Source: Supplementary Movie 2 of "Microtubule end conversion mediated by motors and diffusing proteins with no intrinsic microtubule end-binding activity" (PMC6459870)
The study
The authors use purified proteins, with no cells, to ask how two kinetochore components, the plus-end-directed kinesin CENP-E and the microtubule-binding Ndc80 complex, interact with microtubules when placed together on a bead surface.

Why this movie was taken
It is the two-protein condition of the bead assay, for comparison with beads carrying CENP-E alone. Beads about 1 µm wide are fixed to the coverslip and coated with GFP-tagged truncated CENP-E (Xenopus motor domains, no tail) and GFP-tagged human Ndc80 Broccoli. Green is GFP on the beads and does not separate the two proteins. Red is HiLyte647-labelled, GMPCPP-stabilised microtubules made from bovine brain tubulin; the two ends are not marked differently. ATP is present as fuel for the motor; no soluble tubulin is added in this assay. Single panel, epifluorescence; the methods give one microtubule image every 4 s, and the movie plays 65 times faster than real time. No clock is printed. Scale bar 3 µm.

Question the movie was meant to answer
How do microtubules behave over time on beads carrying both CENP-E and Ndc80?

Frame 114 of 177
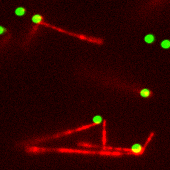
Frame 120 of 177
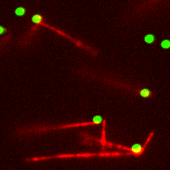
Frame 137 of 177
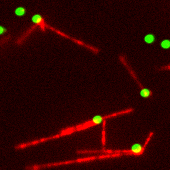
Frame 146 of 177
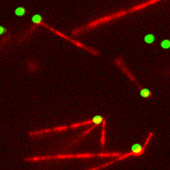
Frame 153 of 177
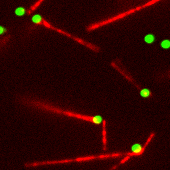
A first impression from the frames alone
Motors on one bead appear to take a microtubule away from a long-lived end-hold on another. Seen: the microtubule end-held on the right-hand bead swings until its wall meets the central bead. Its leading arm then lengthens past the central bead, and its trailing end leaves the right-hand bead about two frames after sliding starts. The central bead draws that end in and keeps it. Known: CENP-E walks to plus ends, so a fixed bead pushes the microtubule minus end first. Inference: the end-hold survives thermal swinging for minutes but yields to axial pull from another bead's motors. The same end trails on both beads, a useful internal polarity check since the ends are unmarked. Swinging also acts as a search that delivers new wall to idle motors. This is one event, and coincident release is possible.

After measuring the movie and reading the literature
One bead tugs a microtubule off another
In one event, a microtubule held by its end on one protein-coated bead swung onto a second bead, shifted about 0.14 µm toward it while still held, came off by the next frame, and was then reeled in and kept by the same end.

What the claim lacks comes first: it is one event, with no polarity marks, no force measurement, and no count of transfers against spontaneous releases. None of five other movies offers a test.

A fixed bead coated with CENP-E and Ndc80 slides a microtubule until its plus end arrives and then keeps that end. Here a microtubule already held in this way swings onto a second such bead.

The right-hand bead holds a 10.7 µm microtubule by one end. Two dark gaps in its labelling keep a fixed distance from the bead over frames 123-132; probably the same microtubule is seen, defocused, from about frame 106. At frame 133 its wall meets the central bead.

Which comes first, pull or release? Up to 133 the speckle position is explained by the swing angle. Between 133 and 134, at almost the same angle, the pattern moves 1.0 px (0.14 µm) toward the central bead while the end is still on the right-hand bead. Near and far parts move equally, and an added 1 px shift was recovered, though near-part correlations are weak. By 135 the end is off. The leading arm then grows by 3.8 px per frame from 21 to 69 px; the trailing end reaches the central bead at about frame 145 and stays. Pull precedes release by about one frame, not two.

The likeliest cause is that CENP-E on the central bead pushed the microtubule minus end first and loaded the hold until it failed. The paper reports that 80% of such holds outlast 28 min, so chance release within two frames of contact is improbable, though the event was picked for being striking. Sideways bending may have helped. The cause and the polarity are inferred, not seen.

Some measurements do not fit neatly. Gliding of about 8 µm/min at 4 s per frame is faster than the paper's mean of about 2.5 for these beads. Two other microtubules bridged two beads for many frames, sliding slowly, before leaving the first; they were not end-held, but show that a second bead does not always win quickly.

The paper does not report the transfer in the parts I read, and its Methods exclude microtubules touching several beads. Motors are known to undo Ndc80 end attachment when Kinesin-1 shares the bead, and single Ndc80 complexes resist plus-end-directed load most strongly. What is left as new is one example of that competition between two beads.

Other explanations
1. Chance release just after contact, then ordinary gliding (about 10%). For: n = 1; holds do sometimes fail. Against: shift before release; low release rate in the paper.
2. Sideways bending or levering at the central bead broke the hold (about 12%). For: the microtubule was captured at a new angle. Against: axial translation at nearly constant angle between 133 and 134. The two loads cannot be fully separated here.
3. Tilt or focus mimics the shift (about 2%). For: length sums show tilt or blur at 135. Against: inner and outer windows move equally.
4. Two microtubules mistaken for one (about 1%). Against: the gap pattern carries through.

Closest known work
PMC6459870 (opened; source, nearest): end-holds on CENP-E plus Ndc80 beads, and Kinesin-1 undoing Ndc80 end attachment on the same bead. Left as new: one event in which the load seems to come from a second, identical bead.
PMC12407084 (opened, passages): single Ndc80 complexes slide under trap force, with greater friction under plus-end-directed force, said to guard against end detachment. Here the load would be in that resisted direction and the hold still fails; many molecules, unknown force.
PMC6904222 (abstract only): driving and resisting kinesin-1 on one microtubule; no end-hold.
PMC5940359 (abstract only): multivalent Ndc80 and force at shortening ends.
Two searches for transfer between beads found no report.

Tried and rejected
Tests the claim needs but that could not be run: transfers against spontaneous releases over many closely spaced bead pairs; polarity-marked microtubules; force on the hold; faster sampling of the release.
Polar tracing of the trailing end failed on several frames (136, 140, 145-147), where it jumped to another microtubule; the straight-axis kymograph was used. Two early bridging microtubules were rejected as replicates because they were not end-held first. Loss of the short microtubule near frame 162 cannot be scored: a faint defocused trace remains. Movie 10 decodes to corrupted frames from at least frame 250. The frame interval is ambiguous: every 4 s, but two successive frames are also equated with 4 s.

